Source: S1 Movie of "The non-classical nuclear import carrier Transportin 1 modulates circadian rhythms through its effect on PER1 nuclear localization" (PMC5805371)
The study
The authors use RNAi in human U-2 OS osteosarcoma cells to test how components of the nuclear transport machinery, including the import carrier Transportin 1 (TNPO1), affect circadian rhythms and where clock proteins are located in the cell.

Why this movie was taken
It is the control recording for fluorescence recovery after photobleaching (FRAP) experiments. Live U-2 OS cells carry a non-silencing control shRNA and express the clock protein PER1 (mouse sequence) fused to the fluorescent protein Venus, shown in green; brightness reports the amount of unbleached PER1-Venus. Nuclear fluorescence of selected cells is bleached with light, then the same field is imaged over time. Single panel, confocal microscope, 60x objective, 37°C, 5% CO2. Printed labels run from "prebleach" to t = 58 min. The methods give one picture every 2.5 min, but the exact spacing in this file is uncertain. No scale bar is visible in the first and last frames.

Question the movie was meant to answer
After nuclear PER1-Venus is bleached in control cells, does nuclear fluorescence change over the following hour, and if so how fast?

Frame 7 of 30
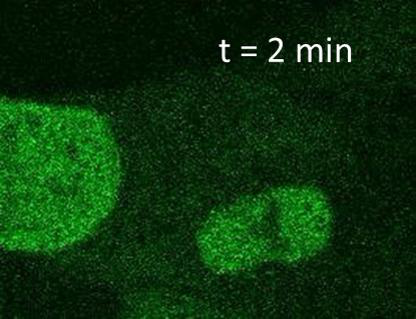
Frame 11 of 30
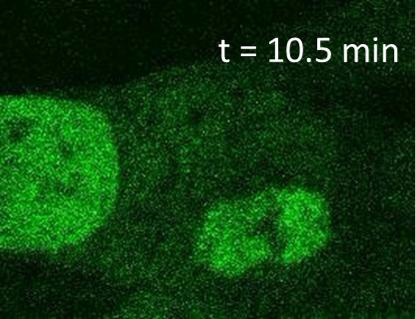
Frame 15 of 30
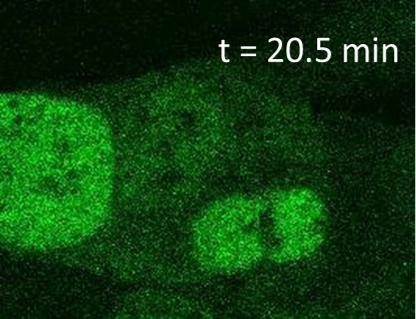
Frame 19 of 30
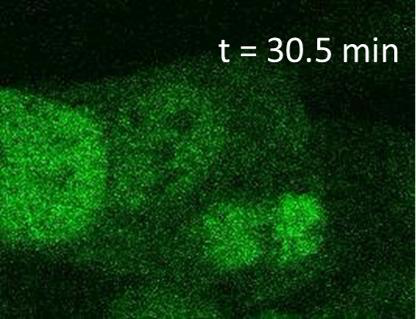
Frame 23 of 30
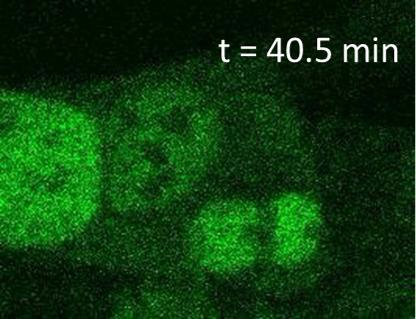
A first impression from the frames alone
The nucleus refills for an hour without visibly draining the cytoplasm. Seen: at bleaching the test cell's cytoplasm falls by nearly half. It rises again over about 15 to 20 min and then stays roughly level while the nucleus climbs from about 19% to about 74% of its prebleach signal. Established: simple one-way import from a closed, dim pool should lower that pool. Inference: something may replenish it, such as export of unbleached PER1, new synthesis with Venus maturation, return from a reversible dark state, or a large cytoplasmic volume above and below the plane. If so, the recovery curve mixes import with supply and is not a pure import rate.

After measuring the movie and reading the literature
Nucleus refills while its cytoplasm stays level
In one control cell the cytoplasm brightens and then stays level while the bleached nucleus refills, but untouched nuclei also dim at the bleach, so part of the apparent resupply may be an imaging effect and the cause was not tested.

The tests that would settle the cause cannot be run on these files: volume-summed z-stacks, cycloheximide, leptomycin B, and a control for reversible darkening. What follows is one control cell and three noisier movies.

When nuclear PER1-Venus is bleached, import from a small closed cytoplasm should dim that cytoplasm. In the main movie it does not. The nucleus climbs from 0.23 to 0.73 of prebleach while the same cell's cytoplasm rises from 0.59 to 0.89 by about 18 min and then averages 0.93-0.94. The first reader's observation holds for 1 of 1 cell, although zones differ (-32 to +41 %/h) and falling background inflates the rise.

The first reader missed a control in the same field. All 7 unbleached nuclei measured in four movies are dimmer at t=2 min, 0.62-0.85 of prebleach. Only 3 of 7 return: two in the main movie and one in S3. In the main movie the left nucleus returns with a time constant of 8.0+/-1.2 min, like the bleached cell's cytoplasm (8.0+/-0.7) and unlike the bleached nucleus (16.8+/-1.2). Dividing by it cuts the early cytoplasmic rise from 55% to 25%. That suggests a field-wide contribution in this movie. S2 speaks against generalising: its cytoplasm rises from 0.51 to 0.66 while its unbleached nuclei do not, so the same correction enlarges the rise. Whether the dip is stray bleaching, a dark state or focus is undecided: texture argues against a large focus jump, edge width for some shift, and the published GFP effect lasts seconds.

The level late cytoplasm is weak evidence for resupply. A closed pool predicts a fall of 23% to 8% for volume ratios of 2 to 6; the measured +12% sits in scatter of similar size. None of the other three movies resolves a drain either way.

Early on, both compartments rise even after correction, which exchange within the cell cannot produce if the reference and plane are sound. Out-of-plane cytoplasm, new protein (PER2::VENUS half-life is about 2 h; PER1-Venus unknown), dark-state return and neighbours all remain open.

The paper says recovery 'largely corresponds' to import and divides by cytoplasmic change to correct bleaching; Figs 4C and 6C plot only nuclear curves. In this cell that reference itself changes. Poor reference regions are a known FRAP problem. I did not test whether this alters the knockdown comparison.

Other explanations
1. New synthesis with Venus maturation, about 30% as an important contributor. For: the S2 rise without a reference rise; PER2::VENUS half-life about 2 h would renew about 28% in 58 min if PER1-Venus were alike (inference). Against: PER1-Venus half-life unknown here, no cycloheximide, and it does not explain unbleached nuclei returning.
2. Export of unbleached nuclear PER1 as sole source, below 15%. Against: the bleached nucleus keeps about a fifth of its signal and exchange cannot raise the total. A cytoplasm shared with the lower unbleached nucleus is not excluded: its right lobe falls -15+/-5 %/h against the left nucleus, but its left lobe rises +11+/-5, so no net loss is shown.
3. Large unbleached cytoplasm out of plane, about 40% as sufficient for the late level phase: ratio 6 or more predicts 8% or less. Does not explain the early rise unless mixing is slow.
4. Neighbour light, moving edges and background drift, about 35% as contributor. For: zones differ from -32 to +41 %/h; background falls by 4-5 levels. The neighbour at the right also loses its nucleus at frame 7 and its cytoplasm goes 0.40-0.48 to 0.89, then 0.81, so a rise is not confined to the marked cell.
5. Display scaling, below 5%: no saturation in nuclei checked; gamma unknown.

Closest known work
Nearest: PMC4169462 (opened), photoswitching artefacts in FRAP, including over-correction when other regions or cells serve as reference and a first post-bleach image that is too dim. Same: fluorescent-protein FRAP and reference-region problem. Differs: GFP-H2B, seconds scale, no nuclear import. Left as new: only the measurement that here the cytoplasm, the paper's own reference, rises after the bleach in one control cell and clearly in one knockdown movie.
PMC4963210 (passages opened): PER2::VENUS whole-nucleus and whole-cytoplasm FRAP, movement both ways, half-life about 2 h. Differs: PER2, SCN and fibroblasts; no conservation test in passages read.
PMC11455965 (passages opened): repeated nuclear FRAP of CapG-GFP. Same assay, other protein.
PMC3415426 (search text only): bleaching during capture. PMC5780497 (search text only): FLIP model of nuclear exchange. Neither opened.

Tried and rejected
A shared return of unbleached nuclei as a general rule: rejected, 3 of 7. Field-wide change as the whole cause of the early rise: rejected for S2, where it goes the wrong way, and in the main movie it leaves +25%. Saturation: none in nuclei checked. Frames 1-5 as a stable baseline: they are copies. Large focus jump as sole cause: texture argues against, edge width argues for some shift; undecided. S3 cytoplasm: too dim. Correlation of cytoplasm boxes with the left nucleus (0.88-0.98): weak, any two rising curves would give it. Fits to S2 and S4 reference and S4 cytoplasm did not converge meaningfully.

